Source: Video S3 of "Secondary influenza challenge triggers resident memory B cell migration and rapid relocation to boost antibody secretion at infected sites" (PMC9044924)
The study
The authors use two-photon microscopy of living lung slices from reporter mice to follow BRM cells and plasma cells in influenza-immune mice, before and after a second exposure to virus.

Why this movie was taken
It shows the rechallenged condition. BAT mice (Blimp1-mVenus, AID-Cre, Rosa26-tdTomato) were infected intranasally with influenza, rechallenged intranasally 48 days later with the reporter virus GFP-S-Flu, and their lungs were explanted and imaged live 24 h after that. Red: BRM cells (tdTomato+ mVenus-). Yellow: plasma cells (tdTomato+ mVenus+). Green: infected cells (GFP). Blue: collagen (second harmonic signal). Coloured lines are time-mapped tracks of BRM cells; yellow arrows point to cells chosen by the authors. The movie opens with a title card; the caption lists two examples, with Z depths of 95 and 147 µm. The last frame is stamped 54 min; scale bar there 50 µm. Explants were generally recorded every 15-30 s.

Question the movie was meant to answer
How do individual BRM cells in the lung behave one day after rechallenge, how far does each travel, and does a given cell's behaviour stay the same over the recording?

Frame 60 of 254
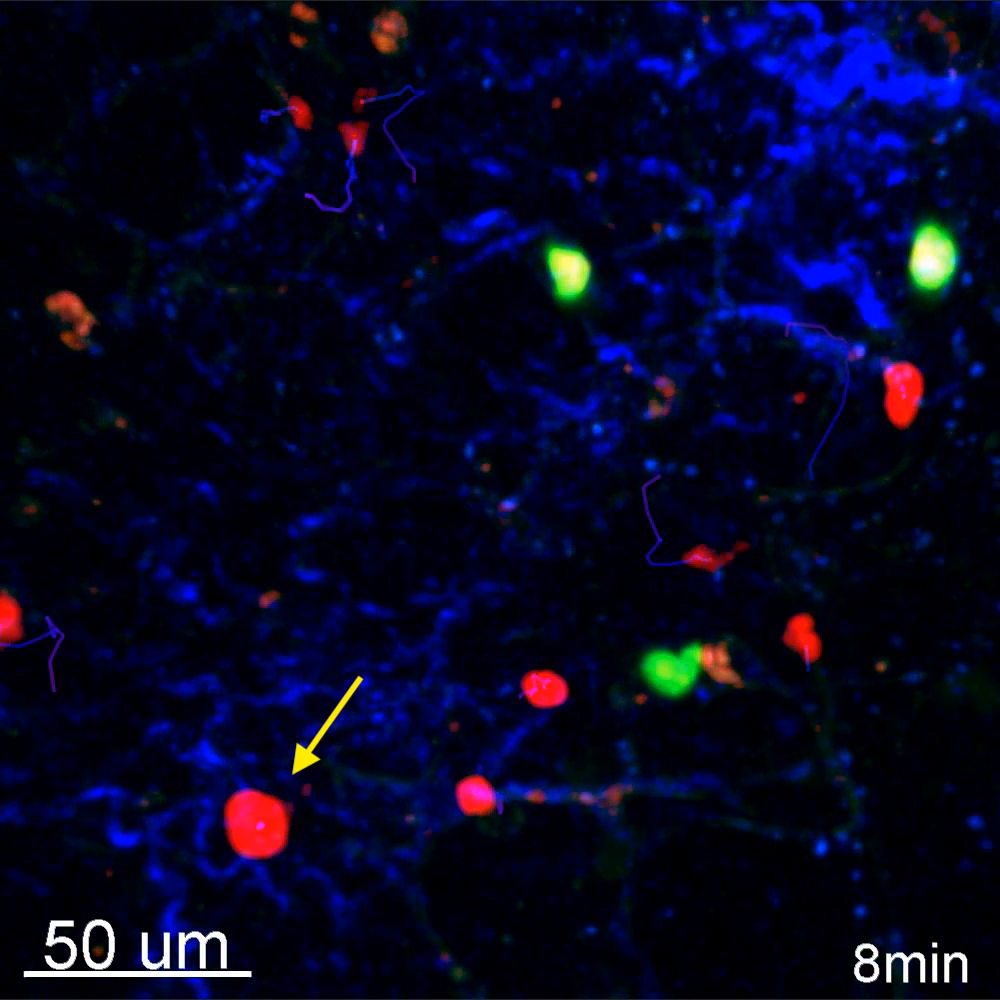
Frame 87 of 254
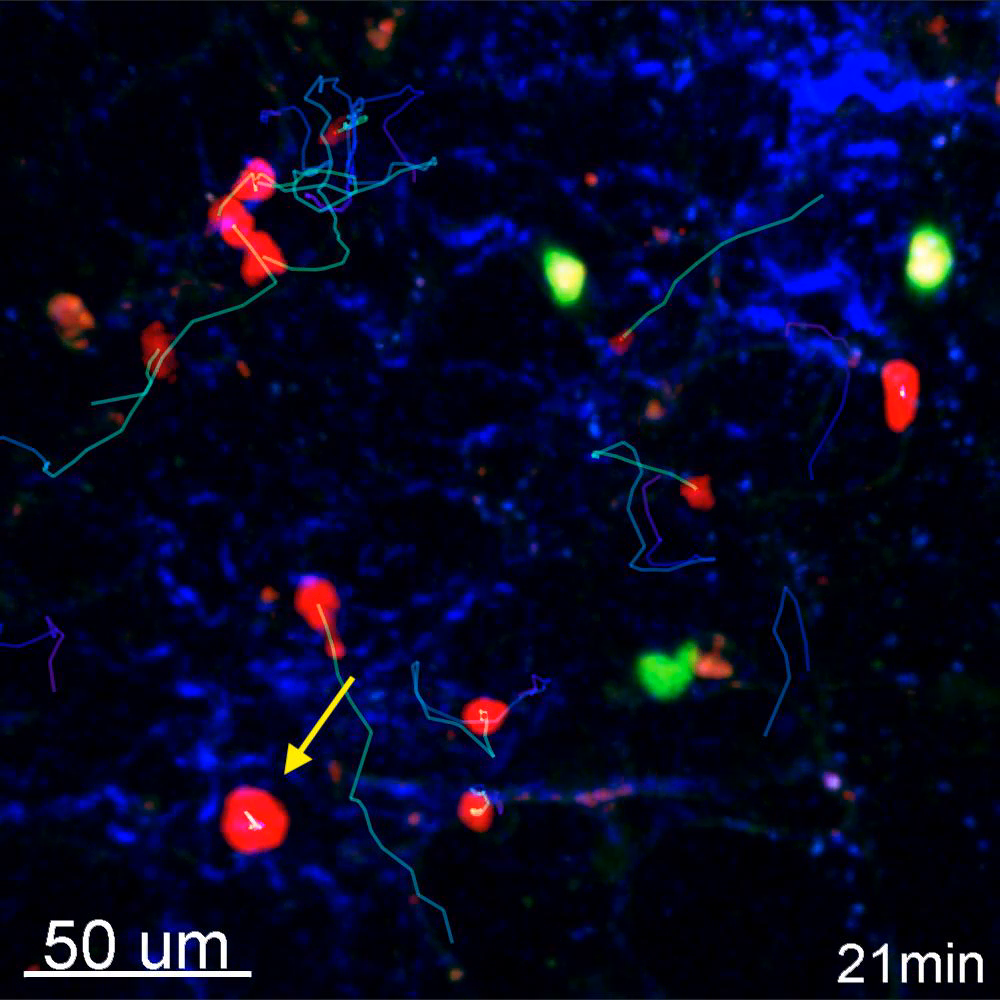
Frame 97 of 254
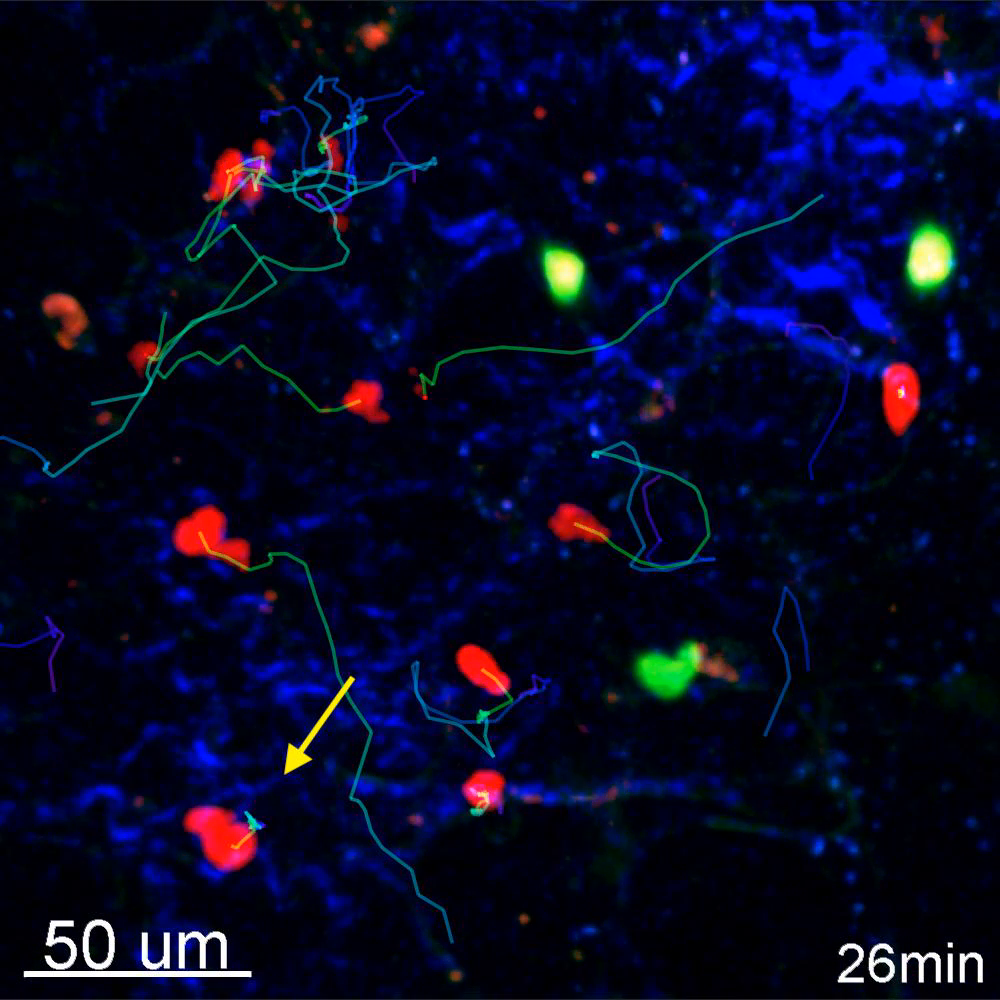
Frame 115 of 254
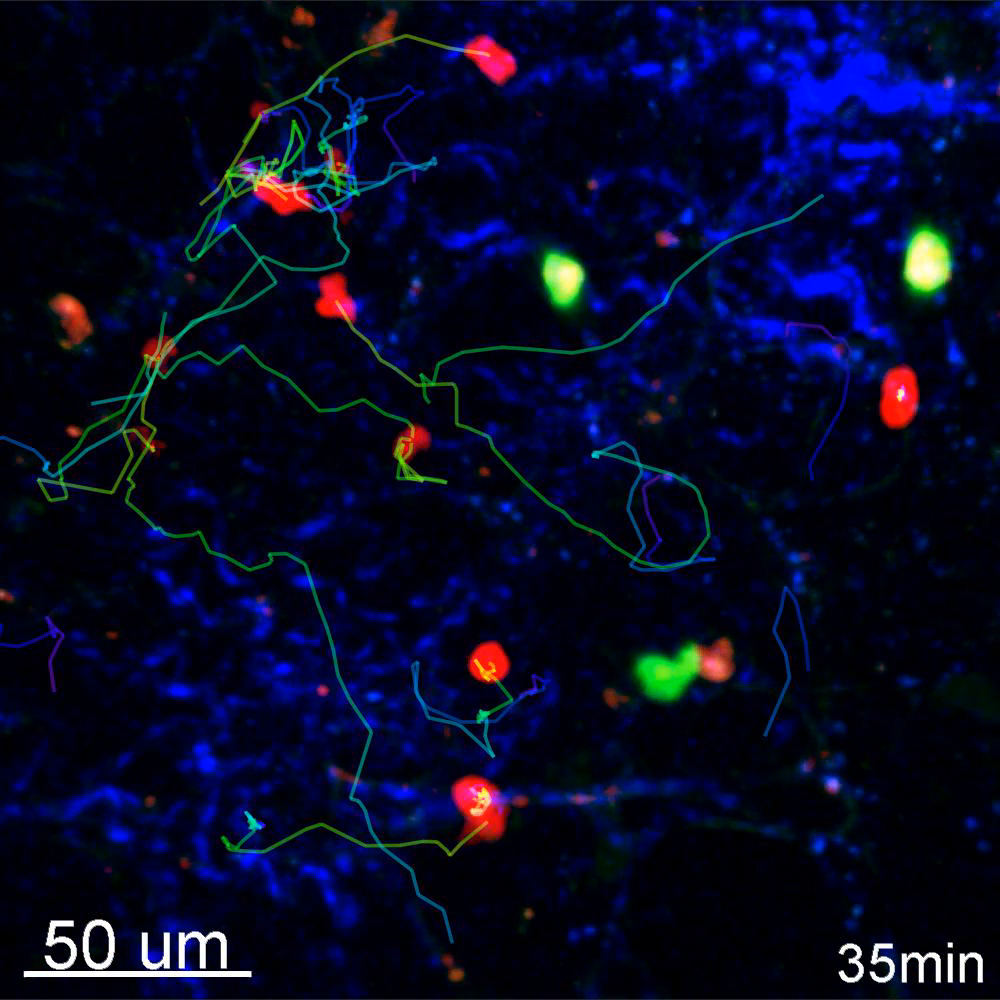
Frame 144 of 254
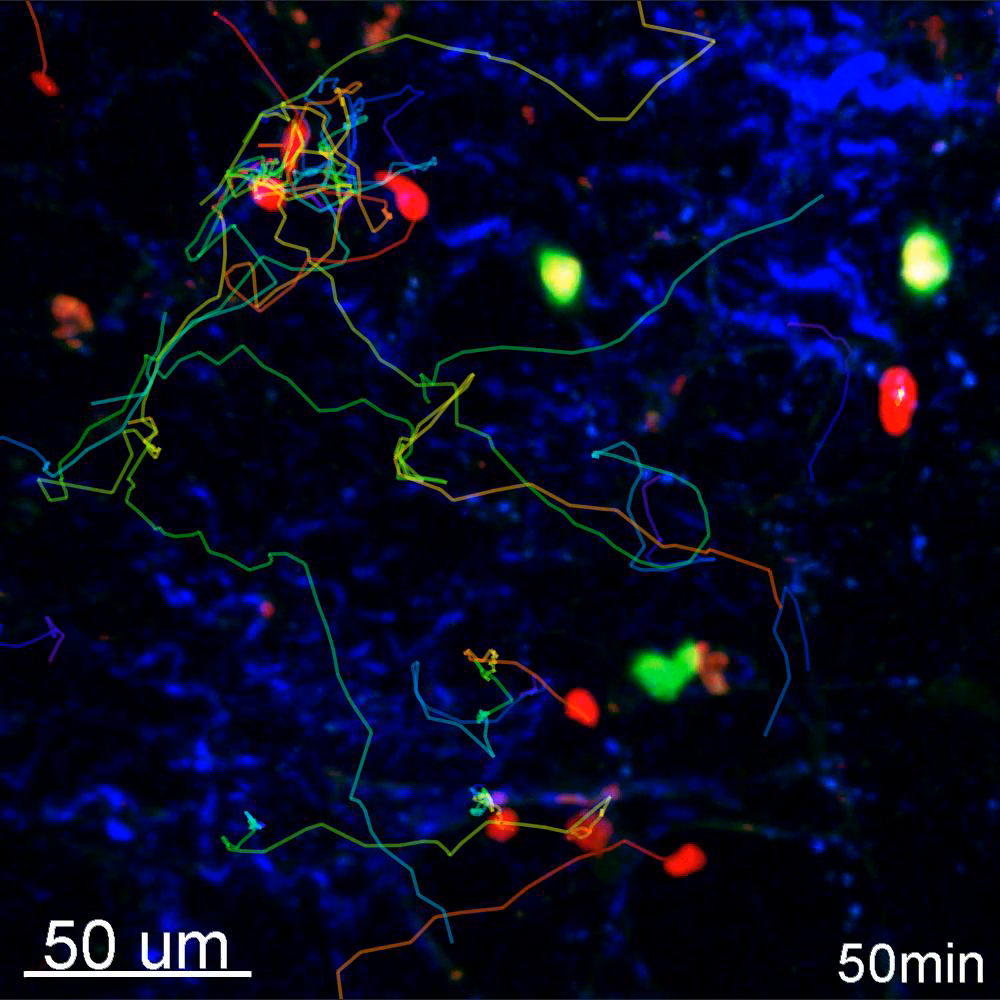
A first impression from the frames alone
BRM cells exchange through a persistent hub that holds no visible infected cell. In the frames, two to several BRM cells occupy one small area from about 8 to 50 min, while individuals arrive, loop, leave and return along overlapping routes. The area stays occupied although its members change. From established knowledge, stromal chemokine or retained antigen can hold lymphocytes locally. My inference is that this could be an antigen or stromal niche that makes BRM cells search repeatedly. A septal junction that funnels traffic is an equally simple cause. S-FLU antigen need not coincide with bright GFP, so absence of GFP does not mean absence of antigen.

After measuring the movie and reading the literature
Memory B cells share a busy lung spot
In one lung slice imaged one day after a second flu exposure, memory B cells milled around in one roughly 40-micrometre patch while a few others (at least three in, two out) came and went, with no bright infected cell visible inside it; whether something attracts them or the tissue layout confines them was not tested.

The tests that would decide the cause could not be run: 3D tracks, walks confined to the real alveolar walls, and staining. Return of an identified cell was not shown in any case. What follows concerns one site in one slice.

In the first example, 24 h after rechallenge, memory B cells concentrate in one small patch near the upper edge. It holds at least one segmented cell in 100 of 100 moving frames and at least two in 87, and is already occupied at the start. By eye, three cells arrive and two leave, three of these five along one south-western corridor. Other fragments stay long, so this is residents with visitors, not complete turnover. The clear loops hug the lower rim.

The concentration is more than independent open-field walkers give. The authors' drawn tracks amount to about 420 um in a 22 um disc against 191 um at the next-best place. Randomly relocated tracks rarely reach the observed occupancy (p=0.004). That null takes the maximum over the field, but contains no walls. Four of 30 outside fragments enter, against 1.4 expected (p=0.03, site chosen after the fact).

No bright infected cell lies inside; the nearest is 63 um away. The wider published view shows only a small pale spot about 60 um above. Dim antigen remains possible.

Several measurements speak against a special attracting site. Beyond 45 um cells do not head toward it; inside, mean radial motion is slightly outward; only between 22 and 45 um is there an inward bias of about two naive standard errors. Cells are slower inside than just outside, but equally slow far away. Example 2, the only other rechallenged field, converges weakly with no dominant spot (228 against 193 um). Resting Video S2 shows none by eye.

Size, curved rim and shared entrance suit a single alveolus or septal junction, which I favour at about 0.5 as inference; a chemokine or retention niche gets about 0.25. The first reader's antigen/stroma interpretation is neither supported nor excluded.

The source paper prints this very track knot in Fig. 2B without comment. It reports faster movement, larger infection-associated patches, CXCR3 dependence, and no direct evidence of directed cohorts. Alternation of confined and straight movement is reported for T cells in inflamed lung (abstract only). The finding is a real but single, already plotted example of local confinement with traffic.

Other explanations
(a) Local chemokine or retention niche. For: excess occupancy; four outside fragments entering against 1.4 by rotation (p=0.03); weak inward bias at 22-45 um; the paper shows CXCR3- and Gi-dependent accumulation at tissue scale. Against: bias only about 2 naive SEM at a post-hoc site; nothing beyond 45 um; no special slowing; 26 of 30 outside fragments never enter; no stain. About 0.25.
(b) Retained or GFP-dim viral antigen, or an infected cell out of plane. For: not excluded. Against: no bright GFP within 60 um in the movie; Fig. 2B's wider view shows only a small pale spot about 60 um above; mobilisation occurs with antigen-unrelated VLPs. About 0.08.
(c) Projection of cells at different depths, or crowd segmentation errors. For: cells overlap without visibly deforming and some are dimmer. Against: shared lateral corridors, and the authors' tracks agree. As main cause about 0.15; it surely inflates simultaneous counts.
(d) Drift or splice artefact: excluded, about 0.02.

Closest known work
Nearest paper opened: PMC9044924, the source. Same cells, same field, the track knot drawn in Fig. 2B, tissue-scale clustering and CXCR3 dependence. Left as new: only the description that this one site keeps residents while 3 cells arrive and 2 leave, away from bright GFP. Search results only, not opened: PMC5647329 (T cells in inflamed lung alternate confined and nearly straight migration guided by vasculature; closest behaviour, but T cells and no shared site in the abstract), PMC12133566 (primed B cells reach lung through CXCR3-CXCL9/10 after a mucosal booster), PMC12759086 (MHC class II-positive T-cell activation niches). No search result describes exchange of BRM cells through one alveolar site; searches cover only openly licensed titles and abstracts.

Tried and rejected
Drift, repeated frames and splices: checked, not the cause. A first measurement of green at GFP cells used wrong coordinates and read near-zero; redone by segmentation, only the latter is used. Automatic tracks break up in the crowd, so per-cell residence and return probabilities are not reported; the null was rerun with hub fragments stitched. Slowing in the hub was dropped as a marker because slow cells occur elsewhere. Steady occupancy alone was not used, since any immobile cell gives it. Not run: walks confined to segmented septa, because the projected collagen signal gives no 3D wall map; track density in Video S2, judged by eye only.

